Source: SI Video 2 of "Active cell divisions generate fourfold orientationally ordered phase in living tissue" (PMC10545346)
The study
The authors film living embryos of the crustacean Parhyale hawaiensis by multiview light-sheet microscopy, extract the ectoderm as a curved surface, track its nuclei, and ask how cell proliferation relates to tissue flow and to the arrangement of cells in the trunk segmental ectoderm.

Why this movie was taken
It is one of the general visualizations of the growth process (Videos 2 to 4, in 3D and 2D); this one appears to be the 3D view. It shows a transgenic embryo with a fluorescent nuclear marker, so bright spots are nuclei; no other treatment is stated. The ectoderm is a single cell layer at this stage, lying over yolk. Single panel, labelled 'trunk segmental ectoderm'. The compass marks anterior (A), posterior (P), dorsal (D, both sides) and ventral (V, centre). The clock runs from 72:30 to 91:55 h, matching hours after egg lay; frames are 5 min apart. Scale bar 50 µm. The exact rendering method and nuclear marker are not given in the text available.

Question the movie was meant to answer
How do the number, position and arrangement of cells in the trunk ectoderm change, if at all, over this period?

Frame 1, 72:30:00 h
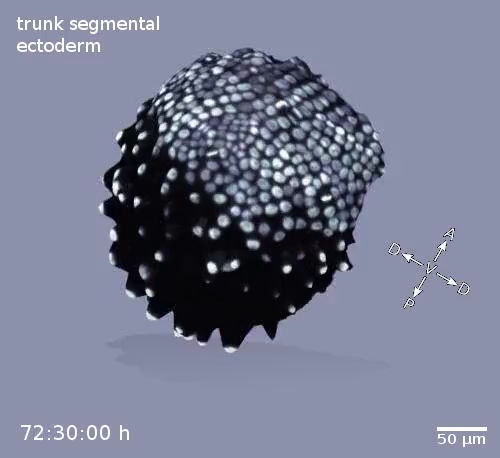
The trunk ectoderm of this *Parhyale* embryo is a one-cell-thick epithelium over yolk, and the nuclear marker shows where each cell lies but not its borders. From other work, ectodermal cells in this crustacean arrange themselves into a grid of transverse rows and lengthwise files. Each new row is one parasegment, and two rounds of lengthwise division, each running from midline to flank, turn it into two and then four rows (PMC5929908). New rows are added posteriorly as the germ band grows. The movie asks how proliferation, tissue flow and cell order relate over about 19 hours.

At 72:30 the germ band is a compact cap of closely packed nuclei. Toward its anterior, nuclei already line up, most plainly in files along the anterior-posterior axis but also across it, while those farther posterior look irregular. Cells are dividing: a few nuclei appear as thin, intense bars, as expected of metaphase plates seen edge-on, one of them beside the anterior files. Beyond the cap, large, widely spaced nuclei lie over the yolk, as known for extraembryonic cells; the spikes there come from the surface rendering. One frame cannot show whether any of these cells will join the germ band.

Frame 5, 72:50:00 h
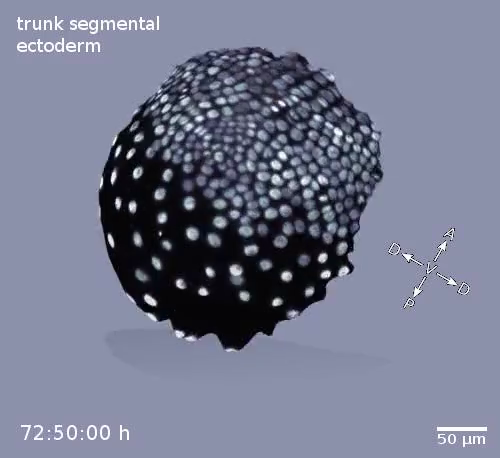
Individual ectodermal cells are completing mitosis while the sheet around them keeps its arrangement. In the small-celled posterior part of the cap, a cell with a metaphase plate at 72:30 has split into two parallel bars within 5 minutes; the sets move apart by 72:40 and by 72:50 have dimmed and blended in with neighbouring nuclei, as expected when chromosomes decondense. Separation within the plane of the sheet gives the epithelium another cell without adding a layer. That spindle lay across or oblique to the anterior-posterior axis, so it does not show the axial bias known from older rows.

The bias does show at the posterior end of the anterior files, next to the ventral midline. A cell there holds a roughly dorsoventral plate from 72:30 to 72:40 and by 72:45-72:50 has become two sets lying one behind the other along the body axis. Division orientation thus already differs between ordered and unordered tissue.

The apparent gain in sparse nuclei over the yolk is not proliferation: they appear and fade as the rendered surface shifts. All nuclei drift posteriorly together, so there is no sign of tissue stretching yet.

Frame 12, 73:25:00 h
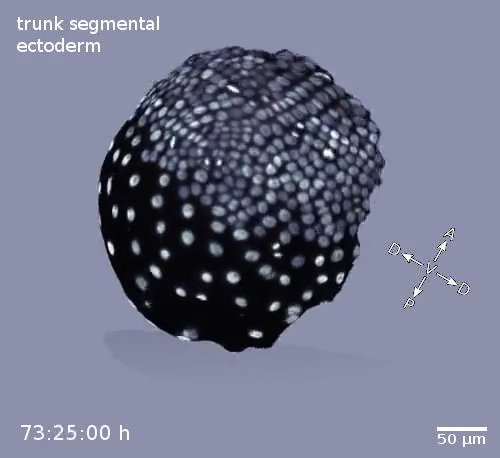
A row at the posterior end of the anterior files is dividing in sequence, starting from the ventral midline. After the midline-side cell that split by 72:45, its neighbours in the same transverse line form roughly dorsoventral plates at about 73:00-73:10 and separate along the body axis by 73:10-73:25, on both sides of the midline; by 73:25 condensed chromatin has reached cells farther toward one flank. This matches the medial-to-lateral wave that turns one row into two (PMC5929908), and each division adds a cell along its file.

Elsewhere mitosis looks uncoordinated. A small cell in the dense posterior part of the cap has condensed chromatin at 73:00, a plate by 73:10, has split by 73:15-73:20 and its daughters are clearly apart at 73:25, so anaphase occupies only minutes. This spindle lies closer to dorsoventral.

A larger-nucleus cell at the cap's loose posterior margin follows, its spindle nearer anterior-posterior. Proliferation therefore reaches the border, where some loosely spaced cells may be germ-band precursors rather than extraembryonic cells. No collective flow is visible beyond a drift shared by all nuclei.

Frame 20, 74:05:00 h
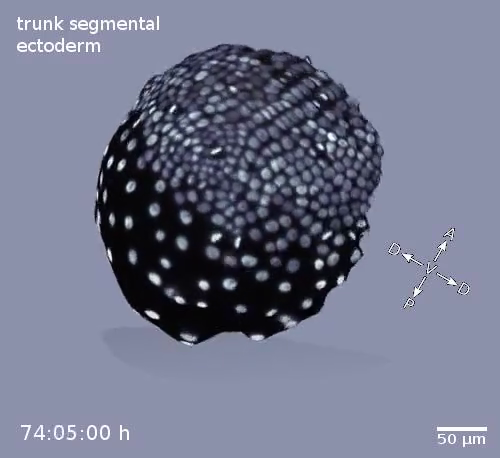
The row-division wave reaches the flank on one side while posterior cells divide with less order. Lateral cells in line with the earlier midline divisions hold roughly dorsoventral plates at 73:35, two side by side, and by 73:45-73:55 their sets have separated closer to anterior-posterior. The row has thus taken a little over an hour from midline to here, about as expected if maturity falls with distance from the midline.

In the dense posterior ectoderm, a small cell beside the pair born at 73:25 condenses its chromatin by 73:30, has a plate by 73:40, splits by 73:45 and has dimmed by 74:00. At the loose posterior margin, by contrast, a cell has held a plate from about 73:40 to 74:05 without splitting, and its larger neighbour brightens gradually before flattening into a plate. The first may be waiting for all chromosomes to attach to the spindle, the checkpoint known from other cells.

The anterior files persist. Germ-band and yolk-covering nuclei shift posteriorly by the same amount, so this is whole-embryo drift or a movement shared by the whole surface rather than stretching of the germ band.

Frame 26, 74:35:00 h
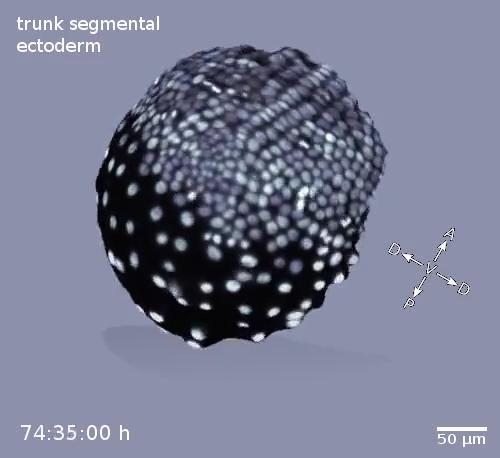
The cell that had been stalled at the loose posterior margin finally divides, so its long metaphase was a delay and not an arrest. That fits a spindle checkpoint waiting for chromosomes to attach, though the frames cannot test it. Its plate splits by 74:15, about 35 minutes after it formed, and the neighbouring plate follows at 74:20-74:25. The four small daughters now form a short line along the margin, nearer dorsoventral than anterior-posterior, so these spindles again do not follow the bias seen in the dividing row.

That row is meanwhile dividing on the other side of the midline, near the edge of view: bars lying roughly dorsoventrally appear there from about 74:15 and continue to 74:35, farther from the midline than the 73:20 figures. The wave therefore runs outward on both sides.

In the dense posterior ectoderm, the cell with a plate at 74:05 splits by 74:10, and its daughters dim by 74:30. Two adjacent cells farther into the sheet condense their chromatin together from 74:20 and are intensely bright by 74:35. They may be sisters that share cycle timing. The general brightening at 74:30 is probably imaging.

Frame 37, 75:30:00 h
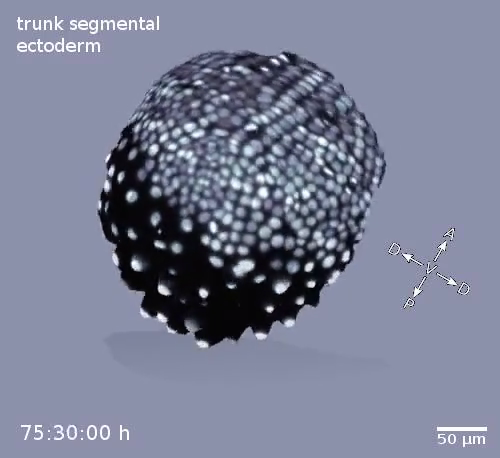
The row wave finishes on its far flank and the next row begins. Lateral figures on the far side of the midline continue outward from 74:45 to 75:15, each a roughly dorsoventral plate that splits along the body axis. At 75:30 a new plate of the same orientation appears at the posterior end of the midline file, about three hours after the first row started there. Rows thus seem to start one after another from the midline, each added behind the last.

In the dense posterior ectoderm, the two adjacent cells that condensed together at 74:20-74:35 divide together, which strengthens the idea of local synchrony. Both show paired bars by about 74:55, and the sets are farther apart at 75:10 and dim by 75:20. Condensation and alignment thus take over half an hour, and chromosome separation only minutes. Both spindles lie closer to dorsoventral, unlike a cell nearer the files that splits along the body axis by 74:55.

The four small daughters at the loose margin dim and round up and now edge the dense sheet. The jagged, emptied yolk region reflects the surface fit, not cell loss.

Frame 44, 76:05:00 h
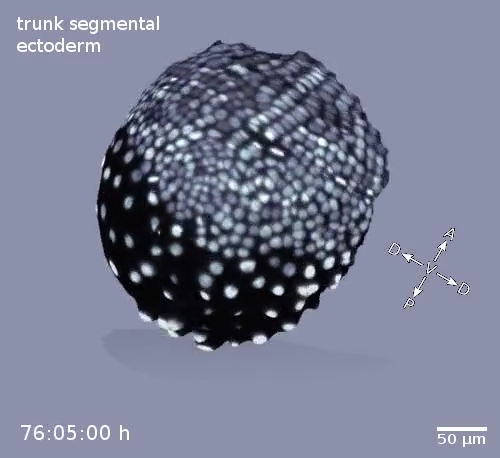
A second row is now dividing outward from the midline, file by file. The midline plate seen at 75:30 has split by 75:45, when the neighbouring file holds a plate; by 75:55 plates stand in the next files, one still intense at 76:05 while the other has dimmed. The wave thus advances about one file every 10-15 minutes. The plates lie roughly dorsoventrally, so division lengthens the files, as known for the rounds that multiply rows (PMC5929908). The dark space around them probably reflects chromatin packed into a small part of each rounded cell. Figures on one flank at the same time lie in line with the earlier row, probably its lateral end.

At the loose posterior margin, one cell forms a plate by 75:35-75:40 and has split by 75:50, its daughters lying closer to dorsoventral. A neighbour follows with a plate from 75:50 that tilts and then looks rounder, without a clear split. Its spindle may be turning, as spindles in other cells can before anaphase. Another plate appears at the lateral margin.

Nuclei over the yolk reappear as the surface fit smooths. Posterior ectoderm remains irregular, with no tissue stretching beyond the shared drift.

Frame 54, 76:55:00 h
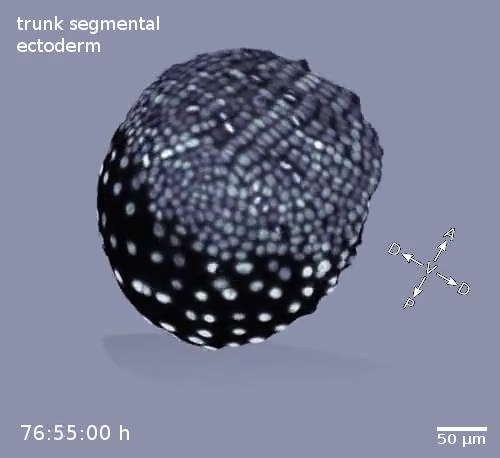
Row order now seems to be spreading posteriorly while the second row goes on dividing. By 76:55 the files reach farther into ectoderm that had looked irregular, and their nuclei are evenly spaced. Neighbouring cells are probably aligning with existing files, though drift on the curved surface could exaggerate this. The bright plate near the midline at 76:05 splits by 76:15, its sets separating closer to anterior-posterior, so that division does add cells along the files. From 76:25 to 76:55 further dorsoventral plates appear in the same row on the other side of the midline, so the wave spreads both ways, as in the first row.

Elsewhere orientation is less regular. The rounded cell at the loose posterior margin divides by 76:15, so its turning plate did lead to anaphase. In the dense posterior ectoderm, a plate visible by 76:20 changes angle by 76:30, rounds by 76:40 and splits by 76:45, consistent with a rotating spindle. A lateral-margin cell holds its plate from 76:15 and splits by 76:40.

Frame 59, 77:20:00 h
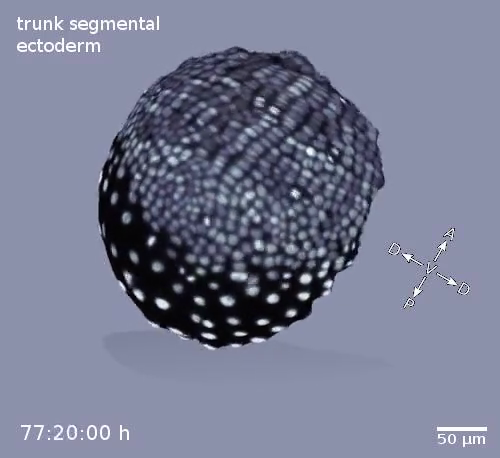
An older, more anterior row starts a new round of division at the midline, while the younger row behind it is still finishing on its flank. A cell of the midline file and its neighbour in the same row hold bright plates, lying roughly dorsoventrally, from about 77:05 to 77:15. By 77:20 each has become a pair of bars separating closer to anterior-posterior. They sit in adjacent files, so their matched timing may reflect equal maturity within a row as well as shared lineage. Farther posterior and lateral, a plate at 77:10 lies in line with the row that began at the midline at 75:30.

The loose posterior margin stays active with more varied orientation. A bright cell there has been replaced by 77:00 by two small, separated nuclei lying nearer dorsoventral, probably its daughters. A neighbour forms a plate by 77:05 and splits by 77:10, nearer anterior-posterior. Farther round the margin, a cell brightens from 77:05 and flattens, but has not split.

The files remain regular, but germ-band and yolk-covering nuclei still shift by equal amounts, so I cannot separate row extension from drift.

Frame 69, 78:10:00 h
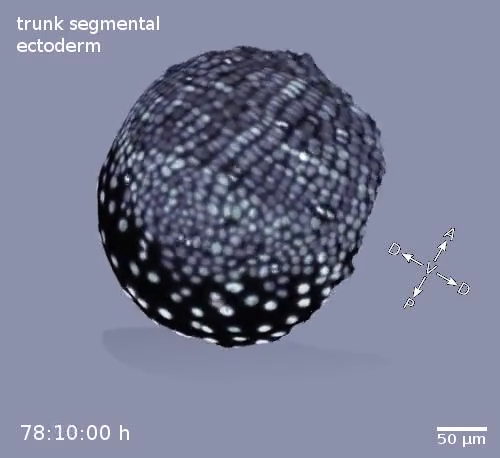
The anterior ectoderm is a grid, with nuclei aligned both along the files and across them, and a third row now starts to divide behind it. By 78:10 the order is clearer behind the earlier file ends, though part of the shift is drift shared with yolk-covering nuclei.

Oriented division probably helps maintain the grid. At the posterior end of the midline file a cell holds a roughly dorsoventral plate at 77:55-78:00, and by 78:10 the plate has dispersed. This is the third such start at the midline, after 72:30 and 75:30, so rows begin dividing roughly every two and a half to three hours. Farther lateral, a cell at 78:10 shows two parallel bars separating closer to anterior-posterior, in line with the outward path of the second row, so one row is still finishing at the flank as the next begins.

At the posterior margin, at least three neighbouring cells condense chromatin by 77:30 and have left mitosis by 78:10, again suggesting local synchrony. The lateral-margin cell also splits, slowly, between 77:45 and 78:10. Farther into the dense posterior ectoderm, another cell splits nearer dorsoventrally by 78:10, so spindle orientation remains varied outside the grid.

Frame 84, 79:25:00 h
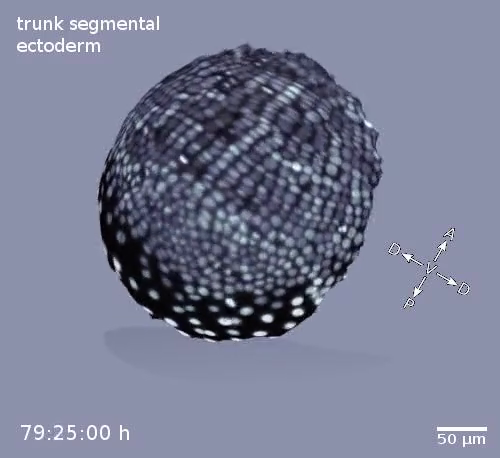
The grid is gaining posterior territory, and the germ band is now beginning to stretch along its axis. By 79:25 aligned nuclei reach farther into the irregular ectoderm and toward one flank. Some of this is drift, but the movement is no longer uniform: since 78:10 the anterior nuclei have moved posteriorly by roughly 7-9 µm and those at the posterior end of the grid by about 15 µm, so the distance between them grows.

The third row divides outward from the midline. Figures appear on one side at 78:25, and on the other two neighbouring cells hold roughly dorsoventral plates at 78:50-79:00; one figure is still intense at 79:10, and another stands on the opposite side at 79:25. Spindles near the anterior-posterior axis mean the daughters extend existing files. A plate at the flank edge of the grid at 79:25 probably belongs to an earlier row.

Near the posterior margin, two adjacent cells are in mitosis together at 78:35-78:50 and have dimmed by 79:00, again locally synchronous. A later plate there tilts between 79:00 and 79:10. By 79:25 the dense posterior ectoderm shows few mitotic figures and its small nuclei hint at curved lines, which may be early alignment.

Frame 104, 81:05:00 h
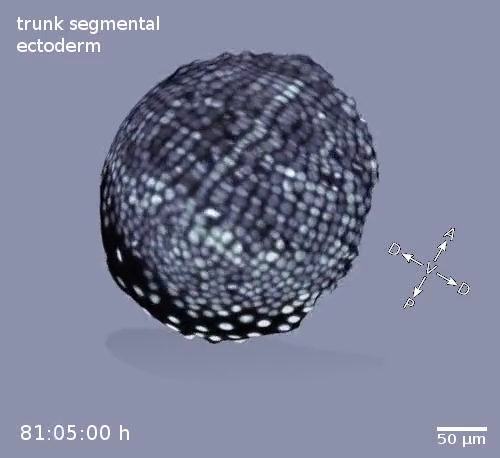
A burst of oriented mitoses now adds cells inside the grid, which probably helps the germ band lengthen. Beside the prominent file, likely the ventral midline, several neighbouring cells hold roughly dorsoventral plates by 80:00-80:15. Separating pairs follow at 80:30 and, farther lateral, at 80:50, closer to anterior-posterior, and most figures are gone by 81:05. In other work, rows multiply by two such rounds running from midline to flank (PMC5929908), and in these already ordered rows this may be the second, though I cannot follow a whole row.

Tissue elongation is now clear as graded movement. Over these 100 minutes the anterior end hardly moves, while nuclei at the posterior end of the file shift about 15-18 µm posteriorly. The yolk-covering nuclei behind them move at least as far, apart from those foreshortened at the rim, so the whole posterior surface is carried along and the germ band does not simply slide over it.

A fourth row starts at the midline: at 81:05 a cell at the posterior file end has a roughly dorsoventral plate, beside a clearer transverse line of bright nuclei. In the dense posterior ectoderm, two adjacent cells divide together around 80:15-80:30, while nuclei increasingly follow curved lines.

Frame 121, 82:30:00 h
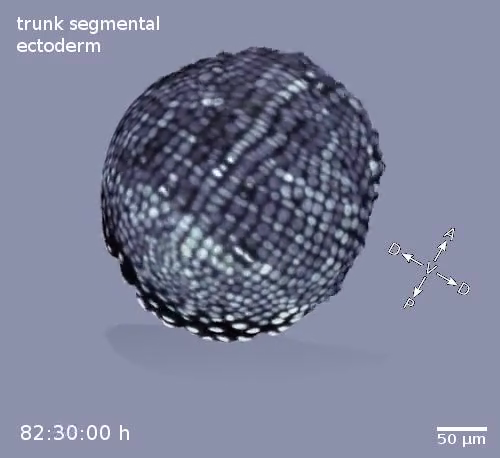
Division now appears to spread sideways along a row at the posterior end of the grid, starting near the ventral midline. The dorsoventral plate seen at 81:05 is a separating pair by 81:20, with an adjacent cell in mitosis. Further figures appear lateral to it at 81:35-81:50 and 82:30, on both sides of the presumed midline. In other work, *Parhyale* rows divide in this medial-to-lateral order, probably following differences in cell maturity, though I cannot prove that all these cells share one row.

Most plates remain roughly dorsoventral, so daughters extend the files. A midline cell that brightens by 82:15 has separated along its file by 82:30, and cells flanking the midline farther anterior divide around 81:20.

The dense posterior ectoderm has a brief, more variably oriented mitotic cluster at 81:20-81:35, then resumes curved lines. Bright nuclei beside it hold a clearer transverse alignment, strengthening the case for a new row. The yolk gap narrows, consistent with posterior elongation, but the whole surface also shifts by 82:30.

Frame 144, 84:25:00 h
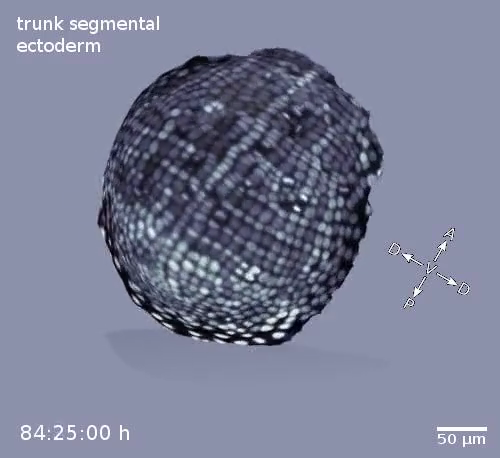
Mitosis now comes in bursts shared by many neighbouring cells, so whole patches of the grid gain cells almost together. On one flank, about half a dozen adjacent cells enter mitosis by 83:30 and show several parallel bars and pairs at 83:45; most have dimmed by 84:05. A smaller set just beside them is in mitosis at 84:25. Consecutive cells at the anterior end of the presumed midline file are also intensely bright at 83:30-83:45. At 84:05 figures line up across the midline farther posterior, and these are gone by 84:25. The flank cells appear to belong to older, more anterior rows than this line, which fits the known maturity gradient, though one medial-to-lateral wave is not proven.

At the posterior edge of the grid, a nucleus bright since 83:10 becomes a plate by 84:05, and a tight cluster of mitotic figures occupies its place at 84:25, the start of another row. The germ band keeps stretching: posterior nuclei move about 12 µm posteriorly while the anterior end stays put. The irregular posterior ectoderm looks narrower mainly because it is carried round toward the rim and seen at a slant. Rows do form from it, but a dense, irregular zone persists behind them.

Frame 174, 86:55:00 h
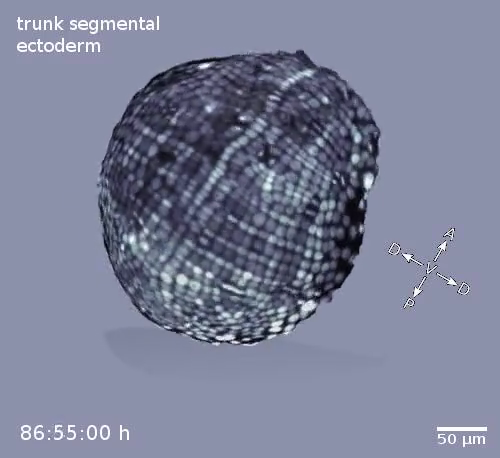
A wave of oriented division now runs along the newest row and extends the grid. It began not at the midline but a few files to one side, in the cell that had its plate at 84:05. Cells next to the midline follow at 84:30-84:40, others on both sides at 84:50, and by 85:15 thin dorsoventral plates stand farther toward both flanks; one flank remains active to 86:30. Neighbours in a row thus divide in sequence, their daughters falling in line as two rows. The known medial-to-lateral order is therefore only partly followed, a variability between neighbouring cells also reported from other rows (PMC5929908).

More anterior rows have their own round: figures appear beside the presumed midline and lateral to it from 85:15 to 86:05, and fewer remain by 86:30. The midline's closely packed file reaches farther posteriorly, as expected if its cells divide along it, and now bends; tissue flow or surface fitting could explain the bend.

The sparse yolk-covering nuclei at the posterior rim have largely given way to dense ectoderm, consistent with elongation, which continues more slowly. The remaining irregular ectoderm lies at the rim, so its apparent shrinkage is partly a slanted view.

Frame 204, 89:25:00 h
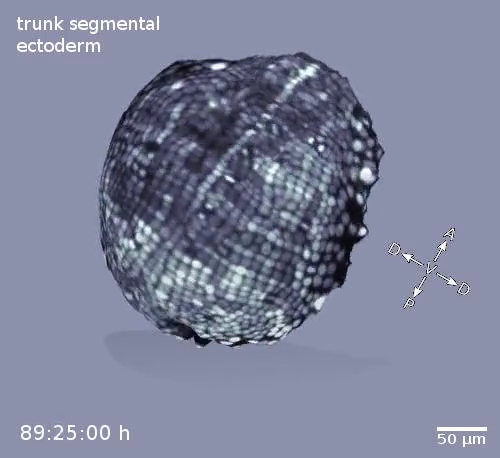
Another row divides at the posterior end of the grid while older parts begin less uniform divisions. At 86:55-87:05 dorsoventral plates appear behind the last divided row, a few files from the midline; by 87:25 a cluster of figures flanks the midline, and more follow on its other side to about 87:45. As in the previous row, the start is not strictly medial.

In the older tissue spindle orientation is mixed. On one flank a cell at 87:45 has paired bars lying closer to anterior-posterior, as do several figures anteriorly beside the midline at 88:35-89:00. Such sister sets imply spindles nearer dorsoventral, which would widen the tissue, while neighbouring plates keep the earlier orientation. In other work, rows that have finished two oriented rounds begin more complex divisions that disturb the grid (PMC5929908), so these cells may be reaching that stage. In the middle of the grid, figures appear laterally at 87:45 and nearer the midline by 88:15-88:35, again not strictly medial to lateral.

Lengthening has paused: posterior nuclei barely move over this interval. Nuclei in the middle and newer rows are now closer along the body axis than across it, as expected after lengthwise divisions without matching elongation.

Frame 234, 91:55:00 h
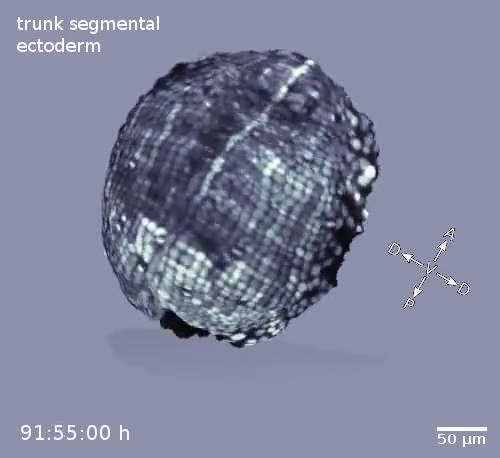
Another burst of oriented mitosis adds cells to the middle and newer rows. At 89:35-89:50 a cluster of figures several files lateral to the midline includes paired bars separating closer to anterior-posterior. Most have dimmed by 90:25, while cells still farther lateral divide from about 90:05 to 91:05, so this round does run outward. Near the posterior end of the midline file, a pair separates along the file at 91:20-91:30. Obliquely oriented figures on the anterior flank at 90:15 and 91:30 keep the less uniform pattern of older tissue.

By 91:55 few figures remain, but regularity is not equal everywhere. The squarest lattice lies in the newer rows toward the posterior, while older tissue beside the anterior midline has become less orderly, as expected once the later, more complex divisions begin. Little further lengthening is visible.

Blocks of brighter nuclei stay together with sharp edges along rows and files, suggesting little neighbour exchange; they may be related cells with different marker levels. The opening within the posterior ectoderm widens, closes and reopens between 89:25 and 91:55, as a gap in the fitted surface would; an early invagination there is possible but not shown.

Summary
The trunk ectoderm of this *Parhyale* embryo grows as a single-layered sheet whose cells divide while their neighbours stay largely in place. At 72:30 it is a cap with files and some rows anteriorly, irregular cells posteriorly, and sparse nuclei over yolk. From the start, rows at the back of the ordered region divide one after another. Divisions begin at or next to the ventral midline at 72:30, 75:30, 77:55 and 81:05 and spread toward both flanks, with most spindles along the body axis, so daughters extend the files. Later rows begin about 84:05 and 86:45, a few files off the midline. Posterior to the rows, spindle directions vary, and loose marginal cells divide and are taken into the dense sheet. Older rows have further rounds, some in bursts. Until about 78 h all nuclei drift together; from then to about 86 h the germ band stretches, and later it hardly lengthens. By 87:45 older tissue divides less uniformly, as known from other work (PMC5929908). A dense irregular zone persists behind the newest rows.

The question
The movie answers this largely. Cell number rises, because plates split into daughters repeatedly (72:30-72:50, 77:05-77:20, 80:15-81:05) and nuclei become closer along the body axis but not across it. Position changes too: between 78:10 and 84:25 nuclei at the back of the grid move roughly 60 µm posteriorly, those at the front about 10 µm, so drift alone is not the cause. Arrangement changes most: a grid spreads posteriorly (compare 72:30, 78:10, 82:30), is most extensive around 84-87 h, and by 91:55 is squarest in the newer rows and looser beside the anterior midline. Oriented division accompanies this order and probably helps build it, but the movie does not show that it causes it. Cell borders and complete lineages are missing.

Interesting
1. A new row begins dividing about every two and a half to three hours, and the wave takes minutes per file. A row-to-row timer, or steady recruitment of cells of equal age, could set this. I am fairly sure of the rhythm, less of the cause. Tracking each row from its formation to its first division would separate these.

2. Order rises with lengthwise divisions and softens in older tissue when spindles vary (80:15-85:45, then 88:35-91:55). Oriented spindles may place daughters on the grid, or cell mechanics may align them afterwards. The correlation is likely; the mechanism is open. Membrane imaging with spindle misorientation, or a brief division block, would test it.

3. The presumed midline becomes a narrow, bright, closely packed file (82:30, 91:55), and blocks of bright nuclei keep sharp edges. The file may be a distinct cell type, and the blocks may be related cells that mix little. The pattern is clear, but marker level or depth could explain brightness. Photoconverting cells would test mixing, and midline gene staining would test identity.

